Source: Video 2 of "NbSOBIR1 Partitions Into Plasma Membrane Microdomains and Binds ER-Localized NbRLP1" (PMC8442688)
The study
The authors look for proteins associated with SOBIR1, a plasma membrane kinase that works with receptor-like proteins in plant immunity. They express tagged proteins in Nicotiana benthamiana leaves and follow them by live confocal imaging, with and without a Phytophthora elicitin.

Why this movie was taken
To follow two proteins together over time. A leaf epidermal cell co-expresses NbSOBIR1-mCherry (red), the plasma membrane kinase, and NbRLP1-GFP (green), a receptor-like protein whose signal the authors use here to mark the cortical endoplasmic reticulum (ER). No elicitin treatment is stated for this movie. Single merged panel, Zeiss LSM880 with Airyscan, focused only on the cell periphery. The caption gives 16 min in total at 5 s intervals; the file has 100 frames, fewer than that implies, so the real time per frame is uncertain. No clock is visible; a red scale bar is printed, but its label is hard to read.

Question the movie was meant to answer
How are the red and green signals arranged at the cell periphery over time, and is there any relation between them?

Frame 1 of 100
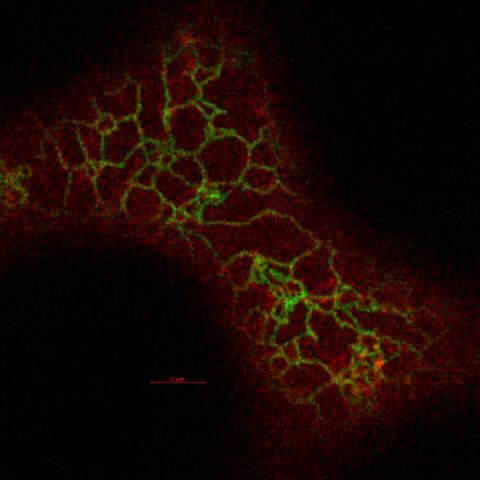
The leaf epidermal cell keeps its cytoplasm as a thin layer between the large central vacuole and the plasma membrane, and the cortical ER spreads through that layer as tubules joined at three-way junctions, with small flattened cisternae. In other plant cells, actin and myosin continually drag, extend and fuse these tubules, while other parts of the network are relatively persistent and may be anchored to the plasma membrane (PMC4033215). Receptor-like proteins and SOBIR1 are made and folded in the ER before secretion. SOBIR1 works at the plasma membrane as the kinase partner of receptors that lack a kinase domain of their own. The movie asks whether the kinase's distribution bears any relation to the ER beneath it.

Here NbRLP1-GFP outlines an intact network of polygonal meshes, with denser patches that are probably small cisternae or crowded junctions. NbSOBIR1-mCherry forms a diffuse, grainy layer that fills the meshes, as expected for plasma membrane seen face-on. Along tubules the mCherry channel is about 40% brighter than in the meshes beside them. An even plasma membrane lying over the ER would not add such a rise, so it means either kinase still in the ER, which overexpression would favour, or GFP light leaking into the mCherry channel, perhaps sharpened by the colour encoding of the merged video. A few brighter spots lie on or beside the network, and one frame cannot show whether they are tied to the ER.

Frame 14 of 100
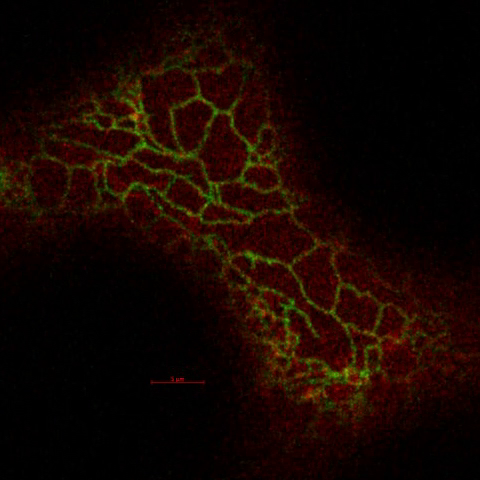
The cortical ER is stirred repeatedly but keeps much of its layout, as expected if actin–myosin pulls on a network anchored at many sites. Across both lobes, tubules marked by NbRLP1-GFP shift and reconnect, yet about two-thirds of those seen at frame 1 still have a tubule within 0.3 µm at frame 14, against roughly a quarter expected by chance. The narrow bridge between the lobes keeps the most: after new links and a brief crowding there around frame 9, a three-way junction and its branches lie almost where they were, perhaps at ER–plasma membrane contacts. In the lower lobe, ER crowds into a dense mass twice, around frame 7 and again at frames 11–12, before opening into wide meshes with a free-ended tubule by frame 14. This is probably cytoplasm streaming past in pulses, or deeper ER brought into focus.

The diffuse NbSOBIR1-mCherry stays even as meshes re-form, supporting a plasma membrane layer that does not follow the ER. Its bright spots change position and often lie within the crowded ER, so they are probably mobile Golgi or endosomal compartments carried in the same stream, though individual spots cannot be followed here. Neither observation settles whether some kinase also lies within the tubules.

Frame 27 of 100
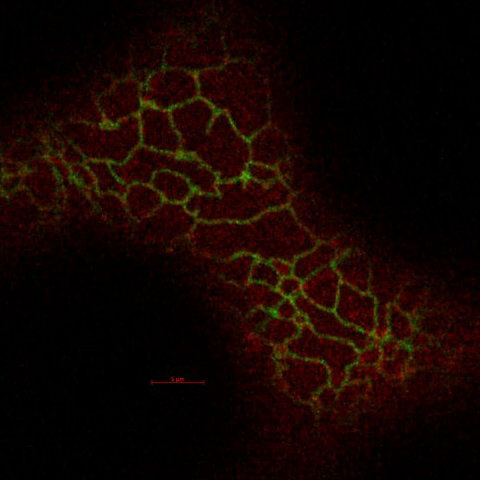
A second wave of crowded ER passes through the lower lobe, spills into the bridge and runs along the inner edge of the upper lobe, then relaxes, which makes recurrent cytoplasmic streaming more likely than a one-off focus shift. NbSOBIR1-mCherry gathers in a bright patch about 4 µm long near the lower lobe's outer margin at frame 16. A dense NbRLP1-GFP mass fills much the same area by frames 17–18, becomes roughly parallel strands by frame 21, then opens into polygons, with several small rings by frame 27. At frames 18–21, ER strands and kinase-bright streaks also lie together in the bridge and along the upper lobe's inner edge. Actin–myosin pulling followed by tubule fusion could produce this sequence.

The patch and later spots contain little NbRLP1-GFP, so they are probably post-ER compartments travelling with the ER, although plastid autofluorescence or motion between channel scans could contribute.

The bridge's outer junction still holds, and so does at least one junction in the upper lobe, strengthening the case for anchoring. Near the latter, a tubule that closed a polygon is now a free-ended stub, probably after detaching. The diffuse kinase layer again ignores this remodelling, while faint overlap along tubules remains unresolved.

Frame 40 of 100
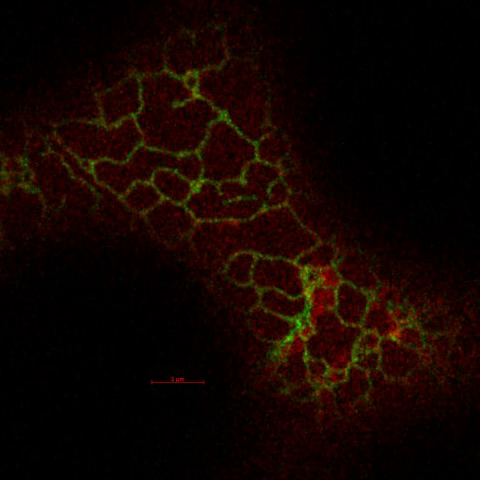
The cortical ER first relaxes and then is swept into a third crowded stream. In the lower lobe, the small NbRLP1-GFP rings give way to wide polygons by frame 36. Roughly parallel tubules align by frame 38, and a dense ER strand crosses the lobe by frame 40. This rapid change after a calmer phase fits bursts of actin–myosin streaming.

With the strand come NbSOBIR1-mCherry patches, the largest about 3 µm long and 1.6 µm wide, lying beside the ER and nearly free of NbRLP1-GFP. They look too large for single Golgi stacks or endosomes, so they may be clustered compartments, thicker cytoplasm or plastid autofluorescence. Their arrival with the ER suggests shared transport, not necessarily attachment.

In the upper lobe, a neighbouring tubule slides sideways by about 2 µm between frames 29 and 30 and meets the earlier free-ended stub, so that by frame 31 the two form one tubule closing the mesh, while another free end appears nearby. Lateral sliding and fusion, known in plant ER (PMC4033215), explain this better than growth of the stub. The bridge tubules largely hold, still consistent with anchoring, and the diffuse kinase layer there stays even.

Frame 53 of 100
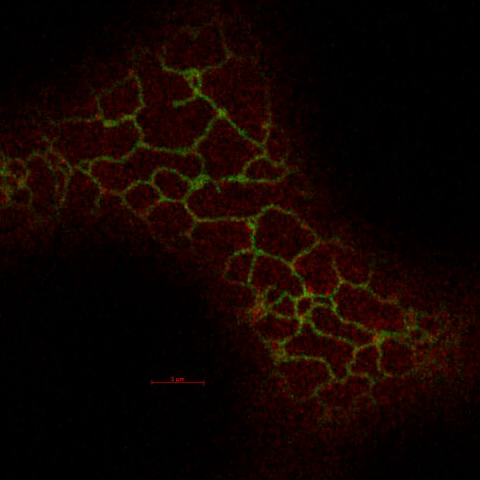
The third crowded stream breaks up and the lower lobe returns to open network, again with fast remodelling followed by relaxation. The dense ER splits into bands by frame 42 and shrinks to one patch by 44. NbRLP1-GFP tubules then briefly bundle around a bright knot at frame 49, which opens into polygons and a small ring by 53, probably as actin–myosin tension eases and tubules fuse.

The large NbSOBIR1-mCherry patches leave the lower lobe with the stream. At frame 43 a diffuse kinase-rich streak crosses the bridge beside a slanting ER strand, and by frame 44 only a short ER strand with a few small spots remains there, supporting shared transport, though not attachment.

The bridge is less fixed than I suggested: its outer junction holds, but a tubule toward the upper lobe is lost and a new one links two meshes. Anchoring is therefore probably local. In the upper lobe, a small ring and nearby free-ended tubule persist throughout, while a neighbouring polygon opens. The diffuse kinase layer still does not follow these rearrangements.

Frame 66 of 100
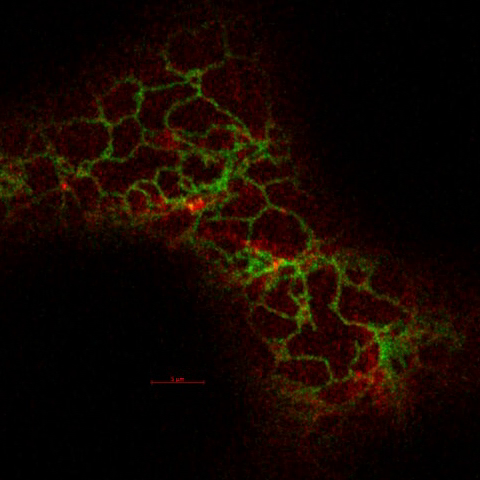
The cell keeps its ER fairly calm until about frame 62, then a fourth and wider burst of streaming begins. In the lower lobe the small NbRLP1-GFP ring collapses into a knot by frame 55, and the network then simplifies into larger meshes with free-ended tubules. By frame 64 dense ER re-forms there and at the edge of the upper lobe. By frame 66 it also crosses the bridge and the outer margin. Sharp polygons persist between these masses, so local actin–myosin transport is likelier than a general focus shift.

NbSOBIR1-mCherry streaks and patches reappear with the crowded ER, mostly flanking it, with some overlap. This repeated pairing supports a shared stream, not necessarily attachment.

During the calm phase the upper lobe shows a clear case of tubule growth and fusion: its free-ended tubule lengthens by more than 1 µm between frames 56 and 57, pauses, then reaches the far side by frame 60 and divides the mesh in two. The small ring beside it is still present at frame 66. A lower-lobe junction and its bent tubule also hold throughout, as does the junction at the bridge's outer edge, consistent with local anchoring.

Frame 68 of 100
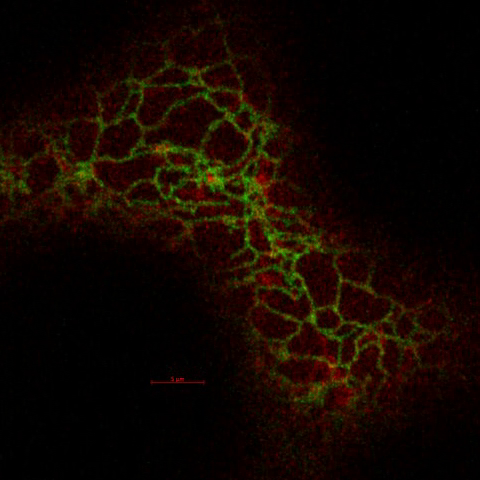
The fourth burst of streaming now moves through the bridge, remodelling the ER there within a single frame step while the lower lobe relaxes. By frame 67, bundled NbRLP1-GFP tubules run lengthwise through the bridge where wide polygons lay. By frame 68 they loosen into small, narrow meshes with side branches, some apparently free-ended. Actin–myosin pulling along the bridge, followed by branching and fusion, could produce this.

The bridge junctions can no longer be picked out among the crowded tubules, so they are either lost or hidden, although ER still reaches the place at the outer edge where one lay. In the lower lobe, the dense ER opens into a ladder of tubules and then polygons, and a free-ended tubule is replaced by a closed mesh. A junction at that lobe's inner margin still holds.

NbSOBIR1-mCherry patches keep changing position, some within crowded ER and others inside meshes. One bright spot sits in an open mesh at frame 67, arguing against obligatory ER attachment. The diffuse layer does not copy the new network.

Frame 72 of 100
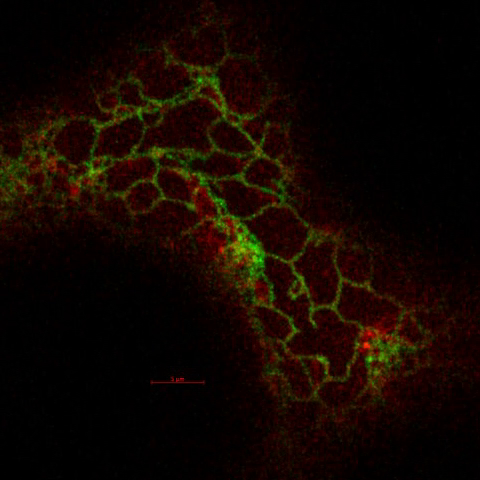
The fourth burst narrows into a lane along the inner edge of the bridge and lower lobe, as if the cytoplasm were now following one actin bundle. Up to frame 69, NbRLP1-GFP tubules still crowd the bridge. By frame 70 they form a lengthwise bundle down the lower lobe's inner side, and by frame 72 this contracts to a compact mass several micrometres long beside the bridge, while a second dense cluster builds at the lower lobe's outer margin.

As the crowd clears, a wide bridge polygon and junctions reappear by frame 72 close to where they stood before the burst, so the ER probably re-forms on lasting anchors or tracks. Between the two lanes, a long tubule with its side junction barely moves, which also fits local anchoring. Just below it, a small closed mesh opens by frame 70 and leaves a free-ended stub by frame 72, probably because a tubule detached.

Patches of NbSOBIR1-mCherry again flank both dense ER masses, with partial overlap in the bridge. This favours shared transport, but does not show attachment. The diffuse kinase layer stays even beneath the newly opened meshes.

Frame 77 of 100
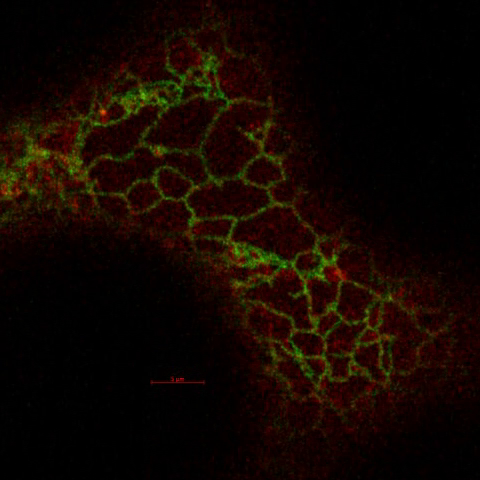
The fourth burst leaves the upper bridge, where the ER relaxes into broad polygons by frame 75, and splits into two streams. One, marked by dense NbRLP1-GFP, moves along the bridge's inner edge, turns across the junction with the lower lobe at frame 76, then thins by 77. The other forms along the upper lobe's outer edge from about frame 73 and lies there as a narrow crowded band at 77. The lower lobe's outer cluster disperses by frame 74. From frame 76 new cross-links divide its large meshes into many small ones, and the free-ended stub now joins the network, probably by tubule growth and fusion. The long tubule beside it still holds.

One small NbSOBIR1-mCherry spot stays on an ER node in the upper lobe in every frame, while tubules around it rearrange. This is the clearest steady pairing so far, suggesting a kinase-containing site, or a held compartment, at an ER–plasma membrane contact. Elsewhere, a brighter spot appears to travel along the upper lobe's margin from frame 75 to 77, about 4 µm in the first frame step and 1.5 µm in the next, though its identity between frames is uncertain. Stationary and mobile kinase-positive structures therefore probably coexist, above a diffuse layer that still ignores the meshes.

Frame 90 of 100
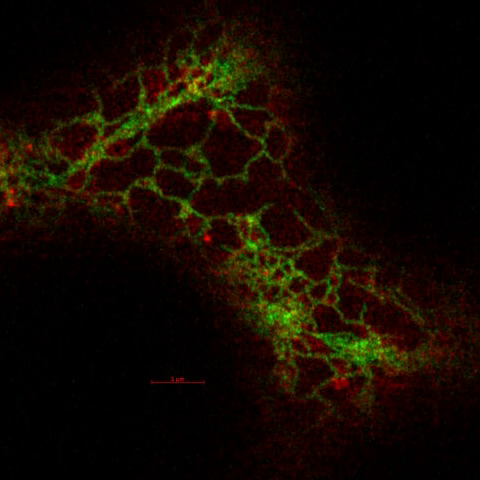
The cell finishes its fourth streaming burst, rests briefly, then starts a fifth. The dense ER along the upper lobe's outer edge grows to frames 79–80 and clears by 82. By frame 83 most NbRLP1-GFP tubules form open polygons, about two-thirds of the tubules seen just before the burst (frame 63) having one within 0.3 µm, so streaming displaces the network without erasing its layout. One ER cluster in the bridge still encircles an NbSOBIR1-mCherry patch. From frame 86 dense ER returns along the upper lobe and bridge. By frame 90 it forms a lengthwise cable through the upper lobe, fine meshes in the lower bridge and two lower-lobe masses, probably as actin–myosin transport resumes along separate tracks.

The kinase spot I called steady holds its node until frame 80 and is gone at 81. From frame 81 a similar spot lies about 4 µm away, and stays on another part of the network until about frame 86. It was probably a compartment pausing on ER rather than a fixed contact site, as expected of plant Golgi bodies, which are tethered to ER yet motile (PMC5853478). Other bright spots sit beside the stream at frame 86 and at the bridge's inner margin, largely clear of tubules, at frame 90. Association with ER therefore looks transient. The diffuse kinase layer again ignores the remodelling.

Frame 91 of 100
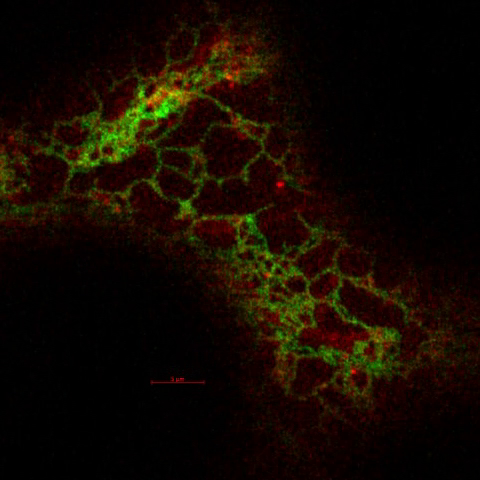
The fifth burst intensifies along the upper lobe while ER only a few micrometres away keeps its shape, so the force is probably confined to an actin track rather than acting on the whole cortex. In one frame step, the narrow NbRLP1-GFP cable broadens into a dense, perforated mass, probably bundled tubules and small cisternae packed together by streaming. Beside it, a ladder of small polygons and a thick node toward the bridge stay in place, while one tubule that joined the cable now appears to curve toward a neighbouring tubule, as if it had detached and reattached.

In the lower lobe, a dense ER mass opens into small rings. An elongated NbSOBIR1-mCherry patch fills the gap beside it, and a mesh at the bridge is also brighter, so signal within meshes is not always even, perhaps because compartments pass beneath. The bright spot at the bridge's inner margin is gone, and a similar one lies in an open mesh about 8 µm away. Whether or not it is the same compartment, it again lies largely clear of ER.

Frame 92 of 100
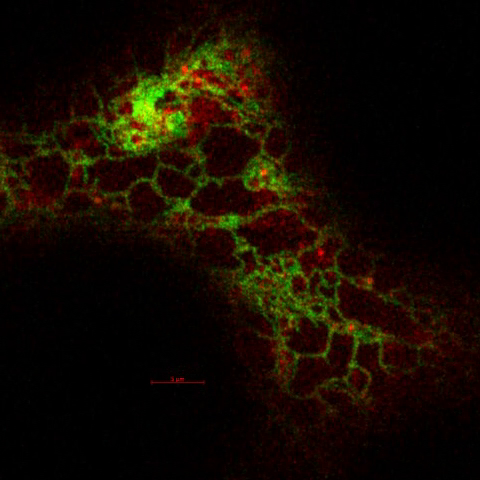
The fifth burst now packs ER into a compact mass in the upper lobe while the outer part of the lower lobe relaxes, so streaming still acts locally. The elongated NbRLP1-GFP cable gathers into a rounded, sheet-like patch, probably tubules and cisternae piling up where flow slows or turns. Small gaps in it exclude both proteins, perhaps where organelles displace the ER. NbSOBIR1-mCherry brightens in an adjacent mesh and as several spots around the mass, again flanking ER more than matching it.

Toward the bridge, a free-ended tubule is replaced by a continuous one that closes a wide mesh, probably by growth and fusion. The thick node nearby holds, although the ladder's rungs rearrange. In the lower lobe's outer part, the dense ER shrinks to a short strand and the elongated kinase patch disappears, leaving open polygons, but crowded fine meshes still fill the lower bridge and the lobe's inner part.

A new ER cluster encloses a kinase spot about 2 µm from where one lay in an open mesh. If it is the same compartment, it joined ER within one frame step, fitting transient association.

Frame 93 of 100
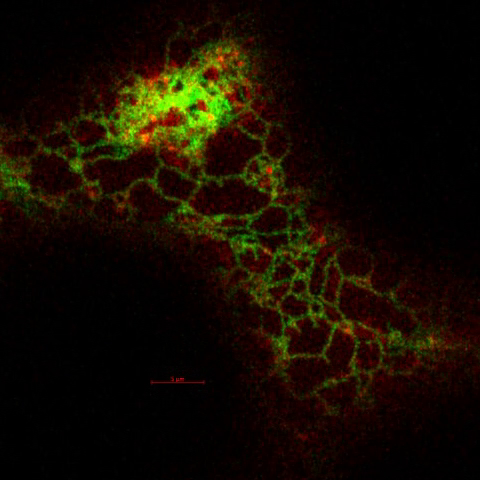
The fifth burst keeps moving ER through the upper lobe, and the densest NbRLP1-GFP region now lies about 3 µm further toward the outer margin. The packed tubules and cisternae have spread over a mesh that was bright with NbSOBIR1-mCherry, so the mass grows to about 11 µm across more than it moves. Kinase patches now sit in small holes within the mass, while other holes still exclude both proteins. The two remain interleaved rather than matched, fitting different compartments packed into one stream.

Just beside it, wide polygons and even a short free-ended tubule keep their shape, again arguing for a local force. The thick node I described as holding has thinned into roughly parallel tubules, and new cross-links divide the wide mesh below, so cisternal ER is probably converting to tubules there. The bridge's fine meshes open into larger polygons.

The ER cluster enclosing a kinase spot loosens into small rings, yet a spot remains within about 0.7 µm. That association outlasts one frame step, though this does not show direct attachment.

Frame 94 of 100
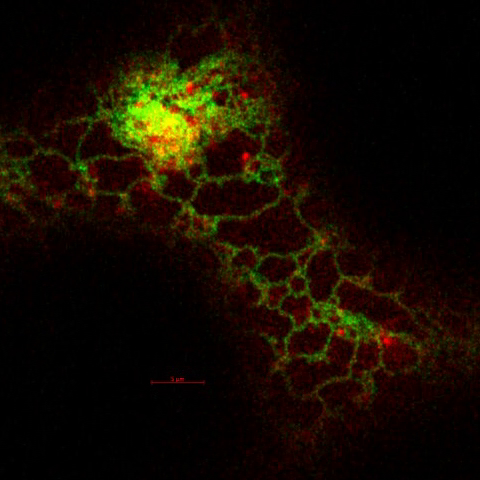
The fifth burst now redistributes ER within the upper-lobe mass more than it carries the mass along: the densest NbRLP1-GFP region lies roughly 3 µm back from the outer margin, while the mass as a whole moves by less than 1 µm and its outer part frays into looser strands. ER may be moving on opposing or crossing actin tracks, or piling up where they meet. In the compact core, NbSOBIR1-mCherry now overlaps it broadly, so my "interleaved rather than matched" reading no longer holds everywhere. The kinase signal there is about 40% higher than one frame ago although NbRLP1-GFP is hardly changed, so leak of GFP light is unlikely to explain it alone, though GFP is partly at its display limit. Stacked compartments in thicker cytoplasm could, and kinase within the ER is also possible. Discrete kinase spots still stand out in the frayed part.

The wide mesh beside the mass keeps its outline, consistent with local force and anchoring. In the bridge, roughly parallel tubules disappear and leave one large mesh, while in the lower lobe a dense ER strand forms with bright kinase spots beside it.

The spot in the ER cluster is replaced by one about 2.5 µm away at the edge of an open mesh. If it is the same compartment, it has left the cluster, again favouring transient association.

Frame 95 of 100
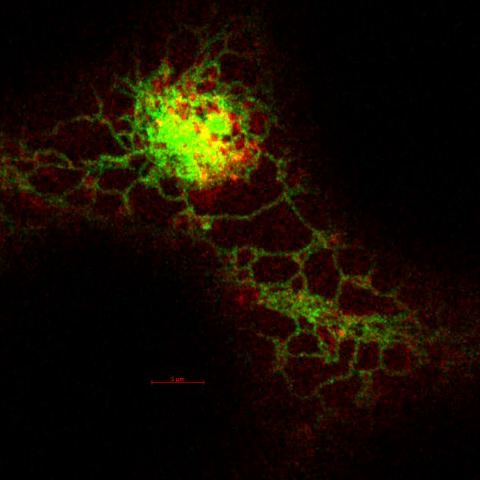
The fifth burst now gathers the frayed ER into a rounded mass roughly 12 µm across, ringed by tubules, several apparently free-ended. Its NbRLP1-GFP core sits about 3 µm nearer the bridge than one frame ago. Actin–myosin flows probably converge here, though thicker cytoplasm around an organelle entering the focal layer could look similar.

NbSOBIR1-mCherry runs through much of the core but is displaced by about 1 µm toward the lobe's outer edge, with a bright rim there and patches in small holes, so the two proteins overlap in part but are distributed differently. In such a bright, thick core, overlap need not mean shared membrane.

The wide mesh I described as keeping its outline has lost its upper tubule and merged with the mesh above, yet its lower tubule holds, so anchoring is very local. The kinase spot at that upper mesh's edge can no longer be identified.

In the lower lobe, the dense ER strand lengthens in both directions over former polygons, probably along an actin track. One kinase spot beside it remains, while the brighter one disappears.

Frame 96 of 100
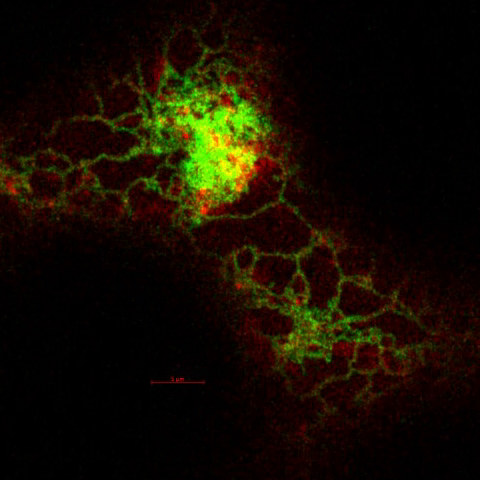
The fifth burst carries the rounded ER mass on toward the bridge, its NbRLP1-GFP core advancing about 2–3 µm and the whole mass about 2 µm, while looser tubules and small meshes open behind it. Directed actin–myosin streaming now fits better than the stationary convergence I suggested last time, although an organelle moving within thicker cytoplasm could also carry this ER along.

NbSOBIR1-mCherry stays displaced toward the lobe's outer edge, as it was one frame earlier, and has also swung toward the bridge, with bright spots at the advancing edge. The two proteins thus keep an offset of about 1 µm as the mass moves, suggesting kinase-containing compartments transported with the ER. The partial overlap in the core still does not show shared membrane.

The long tubule just ahead of the mass keeps its course even as dense ER reaches its inner end, consistent with local anchoring. In the lower lobe, the lengthened ER strand gathers into a compact cluster over former polygons, leaving separate tubules on its outer side. The small kinase spot beside that strand is no longer distinct.

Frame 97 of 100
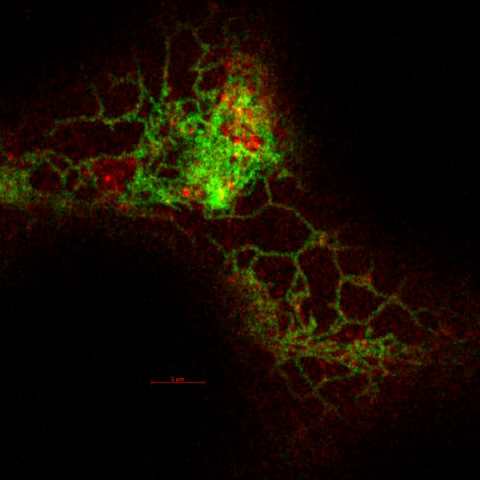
The fifth burst is now dispersing the rounded ER mass rather than carrying it on intact. Much of its dense NbRLP1-GFP core has loosened into a perforated mesh, and only a compact knot about 2 µm across remains, at the edge facing the bridge. Tubules and cisternae are probably being pulled apart along several actin tracks, although part of the mass may have left the focal layer.

NbSOBIR1-mCherry is still displaced toward the lobe's outer edge, with a bright patch in holes there, but it has swung away from the bridge and so has separated from the knot. In the knot the kinase signal is only about two-thirds of that in the core one frame ago although NbRLP1-GFP is just as bright, so the two proteins vary independently. This favours separate compartments sharing a stream over fixed coupling. A nearby mesh also brightens with kinase and holds a spot almost free of ER.

The long tubule by the bridge still spans its mesh, though its junction shifts about 1 µm, so any anchor yields somewhat. Bridge polygons largely hold, while the lower-lobe cluster spreads into a strand across that lobe.

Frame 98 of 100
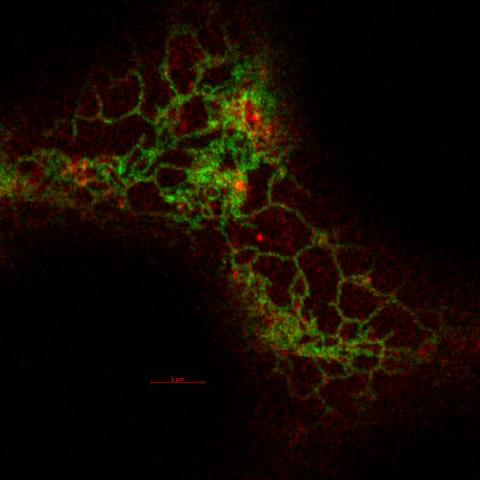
The fifth burst is easing in the upper lobe: the packed ER keeps opening into network, probably as actin–myosin tension falls and tubules separate and fuse. The NbRLP1-GFP core has dimmed into a patchy mesh with polygons about 2–3 µm wide and one small ring, and the compact knot is gone. Toward the bridge, a free-ended tubule is replaced by one joining the mass to the bridge network, while the long tubule and most bridge polygons hold, again fitting local anchoring.

NbSOBIR1-mCherry shows three arrangements at once. A bright spot overlaps ER at the mass's bridge-facing edge, patches stay along the lobe's edge beside ER, and a new spot about 0.5 µm across sits in an open bridge mesh, clear of tubules. The last is probably a mobile compartment, and again argues against obligatory ER attachment. The kinase-bright mesh is now crossed by tubules, with spots clustered nearby.

In the lower lobe, the ER strand narrows into nearly parallel tubules bordered by polygons, and a denser patch gathers at the inner margin.

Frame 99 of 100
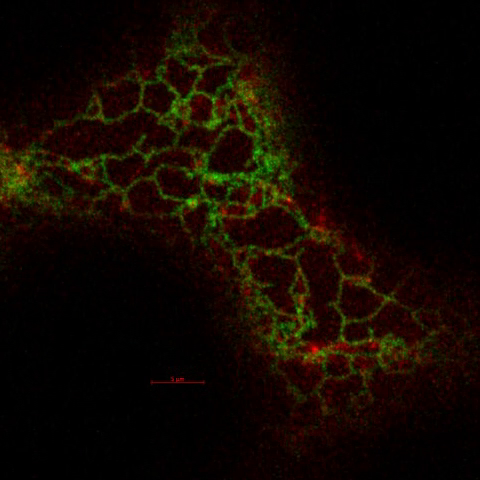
The fifth burst has largely ended in the upper lobe, where packed ER resolves into open network within one frame step, the fast relaxation that followed earlier bursts. A polygon about 4–5 µm across, marked out by NbRLP1-GFP, now lies where the core was. It is bounded by a thick strand with a ladder of small meshes on the bridge side, probably formed as tubules separated and cross-linked. The long bridge tubule beyond holds its course, and so does a short free-ended tubule in the upper lobe, consistent with local anchoring.

NbSOBIR1-mCherry patches fade along that lobe's edge, and the spots at the mass's edge and in the open mesh are gone, though some small meshes stay brighter than their neighbours.

In the lower lobe, a kinase streak about 6 µm long with one bright spot replaces much of the ER bundle, between flanking tubules, while ER gathers at the outer end. Both probably use the same actin track at different moments, favouring shared transport over fixed coupling.

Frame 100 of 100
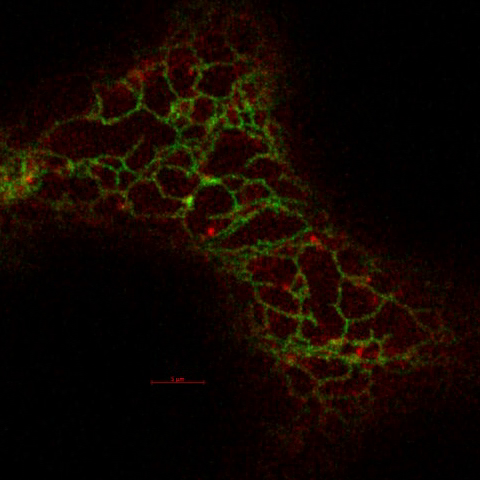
The fifth burst has now ended across most of the cell, and the cortical ER settles into open network. Beside the bridge, the thick NbRLP1-GFP strand and its ladder become thin tubules around a mesh about 4 µm wide. Paired tubules now slant across the bridge, probably drawn along actin. Two bright ER nodes, a junction at the bridge's outer edge and a lower-lobe polygon hold, again fitting local anchoring.

In the lower lobe, the NbSOBIR1-mCherry streak gives way to bundled ER along the same line, supporting my shared-track reading. A kinase spot lies about 4 µm further along, perhaps the same compartment. Another sits in an open bridge mesh clear of tubules, and one beside the outer-edge junction.

Over the movie, the network keeps its layout through single bursts but loses most of it by the end: frame 100 shares little more with frame 1 than chance. The diffuse kinase layer mostly ignores this remodelling, while mobile kinase-positive compartments often travel with or pause beside ER. The mCherry rise along tubules stays constant while the diffuse layer fades by about 30%, so GFP light leaking into that channel is a serious alternative to kinase within the tubules.

